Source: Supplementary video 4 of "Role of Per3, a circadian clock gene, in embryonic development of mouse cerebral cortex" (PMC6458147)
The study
The authors knock down the circadian clock gene Per3 by RNAi in the embryonic mouse cortex, using in utero electroporation, and test what Per3 does in the development of excitatory cortical neurons.

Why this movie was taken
It is the knockdown half of a pair filmed in the cortical plate; a separate movie shows control neurons. Progenitor cells in the ventricular zone of ICR mouse embryos were electroporated at E14.5 with pCAG-EGFP plus the RNAi vector pSuper-mPer3#1. Coronal slices were made at E16.5 and imaged live, for about 20 h in the initial session; imaging was then continued for the cortical plate. Green is EGFP, which fills the electroporated cells and their progeny and does not report Per3 level; cells may have taken up different amounts of RNAi vector. Single panel; white arrows are drawn on some cells, their meaning is not stated. No clock or scale bar is visible in the frames supplied, and the frame interval is not given.

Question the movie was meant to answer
How do Per3-knockdown neurons move in the cortical plate, and what shape do they have as they do so?

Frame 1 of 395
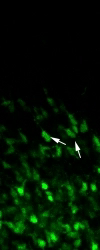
Excitatory neurons of the mouse cortex are born from ventricular-zone progenitors and must travel outward to the cortical plate. In other work, newborn neurons first pass through a multipolar stage in the subventricular and intermediate zones. They then become bipolar and climb radial glial fibres, extending a leading process toward the pia while microtubules and actomyosin bring the nucleus forward in steps (PMC5532600). This experiment asks whether neurons carrying the Per3 RNAi vector still hold that bipolar shape and keep climbing. EGFP marks electroporated cells and their progeny but cannot show how much Per3 each has lost, and radial glial fibres cannot be made out here.

At the start, labelled neurons are crowded in the deeper tissue, where many somata are rounded or overlap, and thin out to scattered cells toward the presumed pial side. The territory beyond them is dark, probably because unlabelled, earlier-born neurons and the marginal zone occupy it. The elongated somata share one slant, about 35 degrees off the straight line to the presumed pia, which is probably the local radial-fibre direction; an oblique path along it need not be a steering error. One arrowed neuron has a spindle-shaped body tapering into a thin, apparently leading process. So at least some cells in the knockdown slice have reached this level with a migratory, bipolar form. Others nearby look angular or branched, though overlap could create that.

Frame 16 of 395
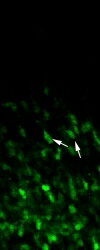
Locomotion in these Per3-knockdown neurons is so far uneven: most somata hold position while their processes and outlines keep remodelling. The arrowed spindle-shaped neuron makes no net pial advance, yet it becomes more tapered and its thin leading process, carrying small swellings, can be followed well toward the pia. A neuron can probe ahead this way before its nucleus is pulled forward, so a pause here need not mean arrest. The neuron beside the second arrow also stays put.

One cell at the leading edge probably did advance. A thin process lay ahead of its soma, and a compact body now sits where that process was, as expected from nuclear translocation, although a focus shift could mimic it.

Deeper, one bright neuron loses its two visible branches and becomes a slim spindle, suggesting multipolar-to-bipolar remodelling. Another gains a short pial-pointing taper, then loses it, so polarity there looks unsettled. Without the control movie, none of this can be assigned to Per3 loss.

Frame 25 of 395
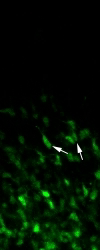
Most Per3-knockdown neurons are still pausing, changing shape more than position. The whole labelled population shifts away from the pia together, which is slice drift rather than backward migration, so only movement relative to neighbours counts. By that measure the arrowed spindle neuron goes nowhere. Its soma stays slim and its beaded leading process keeps about the same length and direction, so its polarity is stable while its nucleus waits. The neuron at the second arrow also keeps its place.

Just deeper, a rounded neuron elongates and sends a thin process toward the pia, probably making or restoring a leading process. Further down, a bright soma extends a pial-pointing taper, which then shortens without the soma following, consistent with probing.

The clearest candidate for movement is also deep: a long spindle resolves into two bodies, and the compact outer one gains ground on its neighbours. This could be a soma translocating, or two overlapping cells separating. Pausing between steps is normal in locomoting neurons, so a knockdown defect is not yet shown.

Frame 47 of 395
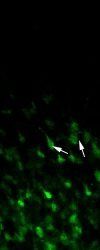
Most of these Per3-knockdown neurons still spend the interval pausing with their polarity kept. The arrowed spindle neuron makes no clear outward advance, but its soma narrows into a teardrop that runs smoothly into its thin leading process. That could be cytoplasm redistributing ahead of the nucleus, a preparatory stage known from other locomoting neurons, though the nucleus itself is not labelled. The neuron at the second arrow draws its two lobes into one compact body without obvious travel.

One cell just deeper than the spindle neuron may have taken a short step. Its soma rises into the path of its pial-pointing process early on, then stays there, as in saltatory migration; the gain is only about half a soma length, so a change of shape could account for it.

Further down, the brightest neuron rounds up and then tapers again, keeping its leading process throughout but not advancing. The body behind it stays separate and neither gains on the other, favouring two neighbouring cells over one translocating soma. Without the control, these pauses cannot be attributed to Per3 loss.

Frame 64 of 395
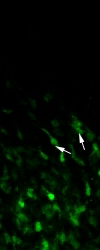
The neurons now differ in how they use the interval: one may advance while the arrowed spindle neuron keeps waiting. At the second arrow, the lower body closes on the pial one and gains modestly on its lateral neighbour, ending as an irregular, branched mass. This could be a soma pulled forward in a short translocation, but two overlapping cells are equally possible, because the bodies merge instead of one leaving its place empty.

The spindle neuron's leading process can be followed farther toward the pia, then only over its earlier length, probably through bending or partly leaving the imaged plane. Its soma rounds up from a teardrop, leaving a sharper neck, without gaining on its neighbours. If the teardrop was preparation for nuclear movement, that movement has not followed.

Just deeper, one neuron slims from a broad-based soma into a rod, while an adjacent two-part profile lengthens toward the pia, suggesting continued polarization. The branches now visible on a lateral neighbour show that bipolar form is not universal here.

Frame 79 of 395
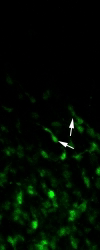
The arrowed spindle neuron looks as if it is preparing to move, but its soma has not yet stepped. The swollen soma first slims into a rod while the distal leading process thickens, and soma and process then join in a smooth taper. The soma barely gains on the neuron just below once the shared pialward shift of the tissue is allowed for. In other locomoting cortical neurons a dilation in the proximal leading process forms before the nucleus elongates into it (PMC5532600), and the thickening here is probably that stage.

The mass at the second arrow resolves into two rounded bodies and a slim pial profile, to which the arrow is reassigned. My earlier reading of one soma translocating there is therefore weakened: overlapping cells are likelier. At the lateral front, a faint neuron holds its soma still behind a long, thin process directed obliquely into the dark territory.

Just deeper, the two-part profile also separates, arguing against one lengthening neuron. Its deeper body becomes compact and angular, and a thin sideways process now links it with the lateral branched neuron; which cell owns it is unclear. Such processes show that bipolar polarity is not uniform in this slice.

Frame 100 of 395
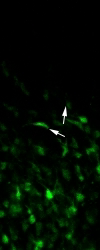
The arrowed spindle neuron now takes the clearest step so far, and it is saltatory. It first waits with a swelling in its leading process ahead of the soma. Between two successive images the soma then moves about a soma length into the stretch the swelling occupied, while the neuron just below barely shifts. This is what nuclear translocation should look like; in other migrating neurons such a swelling holds the centrosome and Golgi (PMC5532600), and microtubules draw the nucleus toward it. Afterward the front keeps extending along the process while the rear lags, so the soma becomes a curved rod.

Its leading process has meanwhile swung nearly parallel to the presumed pial surface. Neighbouring processes also slant strongly, so this is only partly the cell's own deviation, and one cell cannot tie it to Per3 loss.

At the lateral front, the faint neuron elongates into its own long process and gains about a soma length, heading obliquely into the dark territory. The slim pial neuron at the second arrow separates from the two deeper bodies without clear advance, supporting overlapping cells. Below the spindle neuron, a compact cell elongates and forks at its tip.

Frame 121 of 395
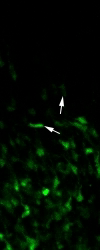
The slim pial neuron at the second arrow now gives a clear saltatory step. A small swelling first sits ahead of its waiting soma. The soma then moves to the swelling's position between two images, extends a thin process toward the pia, and gains more while a lateral neighbour holds still. Farther laterally, the faint front neuron steps at least as far: its long, thin body shortens at the rear into a compact spindle that gains well over a soma length into the dark territory. Nuclear pulling therefore probably still works in at least these cells, though their degree of Per3 loss is unknown.

The spindle neuron does the opposite. Its front stays put, its trailing end shortens, its leading process fades and it straightens into a rod parallel to the presumed pia. This fits rear retraction without advance; process withdrawal and loss of focus look alike here.

Deeper, a two-lobed neuron closes the gap between soma and leading swelling, outpacing its bright neighbour and leaving a short tail, suggesting another translocation. That bright neighbour loses its visible leading process and rounds up. Bipolar advance and lost or hidden polarity thus coexist.

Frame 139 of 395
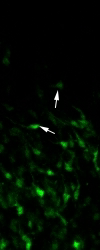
Locomotion in this slice again shows as a pause followed by a quick step. The largest is at the lateral front: the faint neuron stretches into a long, slim body, its rear follows, and it ends compact about one and a half soma lengths nearer the pia, with another faint profile ahead. It has now crossed several soma lengths of the dark territory, so that zone is open to labelled cells. Deeper, lateral to the spindle neuron, another soma waits while a long, oblique process becomes visible, then late in the interval moves into that process and elongates. The compact neuron beside it barely shifts, so this is probably nuclear translocation rather than tissue drift.

The deep bright neuron stays rounded for most of the interval, then draws its pial side into a taper that continues as a thin process, without advancing. Its polarity loss was therefore reversible or only hidden by focus.

The spindle neuron shortens into a compact body without gaining ground. Its thin process is visible again, so its earlier fading need not have been permanent withdrawal. The pial neuron at the second arrow becomes a transverse bar and then a compact soma with a sideways process, gaining little; overlap could contribute to this.

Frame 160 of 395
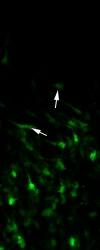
The deep bright neuron now completes a full saltatory cycle. Its leading process first becomes distinct, and a dilation forms where process meets soma. The soma stretches into that dilation, then ends as a compact body at the front with a thin, trailing tail. It gains most of a soma length on the neuron just pialward, so drift cannot explain it. This is probably microtubule pulling on the nucleus helped by actomyosin, as known from other migrating neurons (PMC5532600); neither is labelled here. Its earlier rounding was therefore a pause, not lasting polarity loss.

Lateral to it, a soma and the swelling ahead give way late to one brighter body at the swelling's position, suggesting a similar step, though one of two cells could have left focus.

The spindle neuron's soma stretches into its thickened, oblique leading process, which carries its centre sideways without gain toward the pia. A neighbour overlaps its front, and the tissue itself shifts laterally, so this is elongation rather than a proven step. The pial arrowed neuron stays put and loses its visible sideways process, while a deeper neuron's tip forks.

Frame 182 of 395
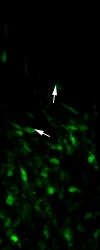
The deep bright neuron takes another pialward step soon after its last one, so its migratory cycle can repeat despite the RNAi vector. Its rounded soma becomes a spindle occupying the path of its leading process over two successive images and gains nearly a soma length on the bright neuron lateral to it. It then holds that position, with a thin process ahead and a faint tail behind.

A nearby neuron takes a different route to a shorter step. It sends out a sideways process from its pial side, briefly looks hooked, and its soma shifts into the bend before becoming compact. Net movement runs obliquely, close to the slant shared by its neighbours, so the sideways process need not mean a nonradial path; overlapping cells also remain possible.

The spindle neuron re-forms an oval soma behind a distinct oblique process, with no net advance. The pial arrowed neuron stays put and dims, likely leaving focus. Translocation works in some cells while others wait; attributing that to Per3 needs the control.

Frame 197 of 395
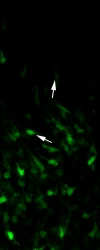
Locomotion is at its most vigorous so far in a slim neuron lying between the two arrowed cells. It first holds its soma in place beneath a long, curved leading process. The soma then moves into that process as a long, thin body and ends about two soma lengths nearer the presumed pia, while the oblique neuron beside it barely advances. This is probably nuclear translocation along an established path, since the body occupies the course the process had already marked.

The pial arrowed neuron shows a fine process ahead, then a faint, slim body occupies that stretch, suggesting another step. Its earlier dimming therefore did not mean it had stopped. Deeper, a neuron becomes a long taper and gains modestly along its process, while its bright neighbour extends a thin pial process but waits.

The repeatedly stepping deep neuron briefly forks its leading end, then rounds behind a single visible process. The spindle neuron compacts without advancing; its process is again lost or hidden. Motility persists, but the neurons are not synchronized.

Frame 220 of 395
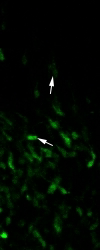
Two neighbouring neurons just deeper than the spindle neuron take quick steps early in the interval. The compact one has a long, thin, oblique process ahead: its soma stretches along that path, then gathers farther forward, leaving its old place almost empty. It shifts more than a soma length while the oblique neuron just pialward barely moves, so this is probably nuclear translocation rather than drift. Much of the shift is sideways, so the process sets a path that is not strictly radial. The long-tapered neuron also shortens as its soma enters its process. Both then pause, and their profiles converge and overlap, so apparent branches there need not belong to one cell.

Their bright, waiting neighbour follows later, slimming into its pial process and advancing against the tissue's backward drift. Its earlier extension was therefore probably preparation for a step.

The spindle neuron becomes a blunt, transverse rod without a visible leading process or pial gain, while the faint pial arrowed neuron gains modestly. In this knockdown slice, stepping persists, but direction and timing remain cell-specific.

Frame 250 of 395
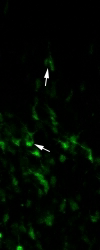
The arrowed spindle neuron is reorganising its polarity rather than travelling. From one end of its transverse soma it shows a thin process that curves toward the pia. The process then forks while the soma contracts into a compact, cup-shaped body that only follows the tissue's backward drift. Its blunt form was therefore not lasting polarity loss. Forking could be direction-seeking or early dendrite-like branching, though an overlapping cell may contribute.

The pial arrowed neuron probably steps: its body becomes distinct farther forward, partly with a focus change, keeps that gain against the drift and ends with a thin pial process. Between the two arrows, one neuron appears to slide sideways and pialward, lies transversely, then turns upright, so a nonradial move need not fix its direction.

The deep bright mass resolves into a long, oblique taper, suggesting leading-process extension with modest gain. Lateral cells form a star-like cluster that later separates into two bodies, favouring overlap over one multipolar neuron, while a long process reaches it from their neighbour.

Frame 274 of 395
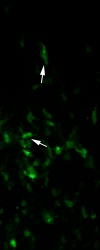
The arrowed spindle neuron probably turns its reorganised polarity into a step. Its cup-shaped soma waits below the forked processes, then appears most of a soma length nearer the pia as a triangular body with one prominent oblique process, while the neuron just below stays put. This fits nuclear translocation into the base of the fork, with one branch taking over as the leading process. The shift happens between two successive images and the gain persists, though a faint ring left below means an overlapping cell could contribute. The soma then becomes a transverse bar, so its orientation is still unsettled.

The pial arrowed neuron first extends a clearer, curved process. Late on, its lobed body slims into a spindle occupying that process's base, suggesting a modest step.

Deeper, the long oblique taper gathers into a compact mass near its front, probably rear retraction, though overlap complicates this. A lateral neuron likewise gathers its soma forward into its shortening process. The long profile between the arrows separates into several bodies, weakening any reading of it as one upright neuron.

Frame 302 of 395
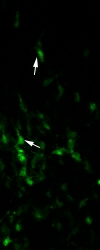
Locomotion is now most sustained at the pial front. A faint neuron that began beside the arrowed pial neuron waits, elongates, then gains about two soma lengths in successive shifts, keeping a slim bipolar form while its arrowed neighbour barely moves. It enters the dark outer territory, so repeated nuclear translocation probably carries this labelled cell through that zone. The arrowed pial neuron instead compacts its soma behind a swelling and a fine leading process, possibly preparing a step.

The spindle neuron repolarizes without advancing. Its transverse bar briefly looks two-lobed, rounds up, then draws out a pial-pointing process and ends as a teardrop. Its sideways orientation was therefore reversible, though the lobes may be overlapping cells.

Just pialward of it, a triangular neuron slims behind a long leading process and gains roughly a soma length. The lateral spindle also moves forward and rounds, as with rear retraction. Another neuron stretches sideways toward the branched cluster without pial gain, so radial orientation remains uneven.

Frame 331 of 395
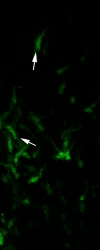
The pial arrowed neuron completes the step it seemed to be preparing. Its soma waits while the swelling and leading process ahead thicken, then late in the interval merges into them as a long spindle, gaining most of a soma length while deeper neighbours hold or drift back. The faint front neuron keeps advancing until it leaves the field, so locomotion in this cell outlasts several cycles.

The spindle neuron also translocates. It elongates, briefly gathers behind a beaded process, then enters that process as a slim, oblique rod, moving about a soma length past the bright neuron below. Its repolarization therefore did lead to movement. A smaller body beside it slims and advances too.

The bright neuron below sends a thick, oblique process without soma advance. A deeper neuron extends a sideways process that gives way to a pial-pointing one, probably by branch selection. Laterally, the sideways-stretched neuron compacts against the branched cluster, where a thin, oblique process becomes clear; overlap hides its owner.

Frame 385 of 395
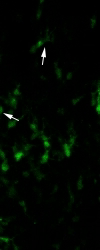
A neuron in the lateral branched cluster turns its long, thin, oblique process into a migration path. The process thickens near the cluster, a spindle-shaped soma occupies it, then separates and gathers into a compact body more than a soma length away, still with a thin process ahead. This is probably nuclear translocation followed by rear retraction. The earlier thin process therefore most likely belonged to a cell inside the cluster, which was at least partly overlapping neurons.

The deep bright neuron climbs behind a tapered process, gaining about two soma lengths over several shifts while the bright neuron lateral to it holds still.

At the front, a neuron beside the pial arrowed cell overtakes it and advances several soma lengths; another does so farther laterally. The arrowed cell stalls, ending oblique and lobed with an apparently branched tip. A separate slim body lies beside that tip shortly before, so the branches may be overlapping cells rather than early dendrites. The spindle neuron moves sideways and pialward until it reaches the field edge, helped by a lateral shift of the whole tissue. Locomotion persists in this knockdown slice, but not uniformly.

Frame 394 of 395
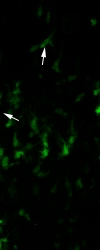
These neurons are still remodelling and stepping as the movie ends. At the front, one of the apparent branches beside the arrowed pial neuron's tip gives way to a separate slim body, which stands clear more than a soma length farther out and then shortens. It was therefore probably an overlapping bipolar neuron that stepped past, not a branch of the arrowed cell. That cell is left with one dominant oblique process and a short side branch, without clear advance, and its deeper lobe separates as another body, so my earlier reading of one lobed cell was probably wrong.

Beside the bright neuron deeper than the spindle neuron's arrow, a thin process sharpens toward the pia, then a teardrop soma with a tapered leading process stands clear, about a soma length farther out, while the bright neuron stays behind. This is probably nuclear translocation by a previously overlapping cell, although a focus change could help reveal it. A deep rounded neuron instead extends a thin sideways process while its soma waits.

The spindle neuron has essentially left the field. Bipolar stepping thus persists to the end in some cells, alongside pauses and sideways probing; whether Per3 loss alters their frequency needs the control.

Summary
Cortical excitatory neurons climb from their ventricular birthplace by extending a leading process toward the pia, then pulling the nucleus into it, a microtubule- and actomyosin-driven cycle known from other work (PMC5532600). Frame interval is unknown, and the file holds only 80 distinct images, each repeated for 3 or 6 frames, so a jump within one image has no measurable speed. At frame 1, labelled neurons were dense deeper down, sparse toward the presumed pia, and shared a slant of about 35 degrees. Until about frame 79 most paused while remodelling. The arrowed spindle neuron then moved about a soma length between two images (79–85). A faint lateral neuron crossed about four soma lengths of the dark outer territory (85–139), the pial arrowed neuron stepped by frame 121, a deep bright neuron stepped twice (139–182), and a slim neuron gained two soma lengths (184–197). The spindle neuron mostly waited, repeatedly losing, regaining and redirecting its visible process, with further steps at 259–265 and 319–325. More slim neurons crossed the outer territory from about frame 274, and stepping continued to frame 394. The tissue also shifted sideways by several soma lengths in its deeper part, which helped carry the spindle neuron out of the field.

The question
The movie answers this partly. Per3-knockdown neurons in this slice can migrate by saltatory locomotion: many pause, then move a soma length or more into an existing process. Moving cells are mostly slim and bipolar, with a tapered leading process and sometimes a swelling ahead of the soma. Shape is unstable: somata round up, lie transversely (frames 220, 274) or fork (frame 250). Many oblique paths follow the slant shared by neighbours and need not be misdirected. The control cortical-plate movie also shows stepping, oblique bipolar cells and some branched ones, so none of these alone marks knockdown. Its labelled profiles are more parallel, however: an alignment index (1 = all parallel) averages about 0.7–0.75 in control, against 0.55 over the same number of images here and about 0.4 later. With one slice each, different labelling density and unknown Per3 level, that is a lead, not proof. My step-rate comparison was inconclusive.

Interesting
First, the knockdown slice is less uniformly aligned than the control, and the spindle neuron turned transverse before re-forming a process and stepping (frames 197–331). Steering may be separable from nuclear pulling. Confidence is moderate for the difference between these two slices, low for Per3 as its cause, since scaffold or tissue deformation could produce it. Test by 3D imaging with labelled radial glia, comparing path angles in control, knockdown and RNAi-resistant Per3 rescue.

Second, swellings ahead of waiting somata sometimes preceded steps (frames 79–121, 302–331). In other cortical neurons such dilations contain the centrosome (PMC5532600), making them possible predictors of translocation. Confidence is moderate for the sequence, low for their content here. Test with centrosome and nuclear markers, measuring swelling-to-step delay.

Third, neighbouring neurons stepped asynchronously, and some at the front overtook the pial arrowed cell (frames 331–394). This could reflect different RNAi doses, birth timing or local scaffold contact. Confidence is high for asynchrony, low for cause. Test by tracking cells with a knockdown-linked reporter, measuring Per3 per cell and birthdating.

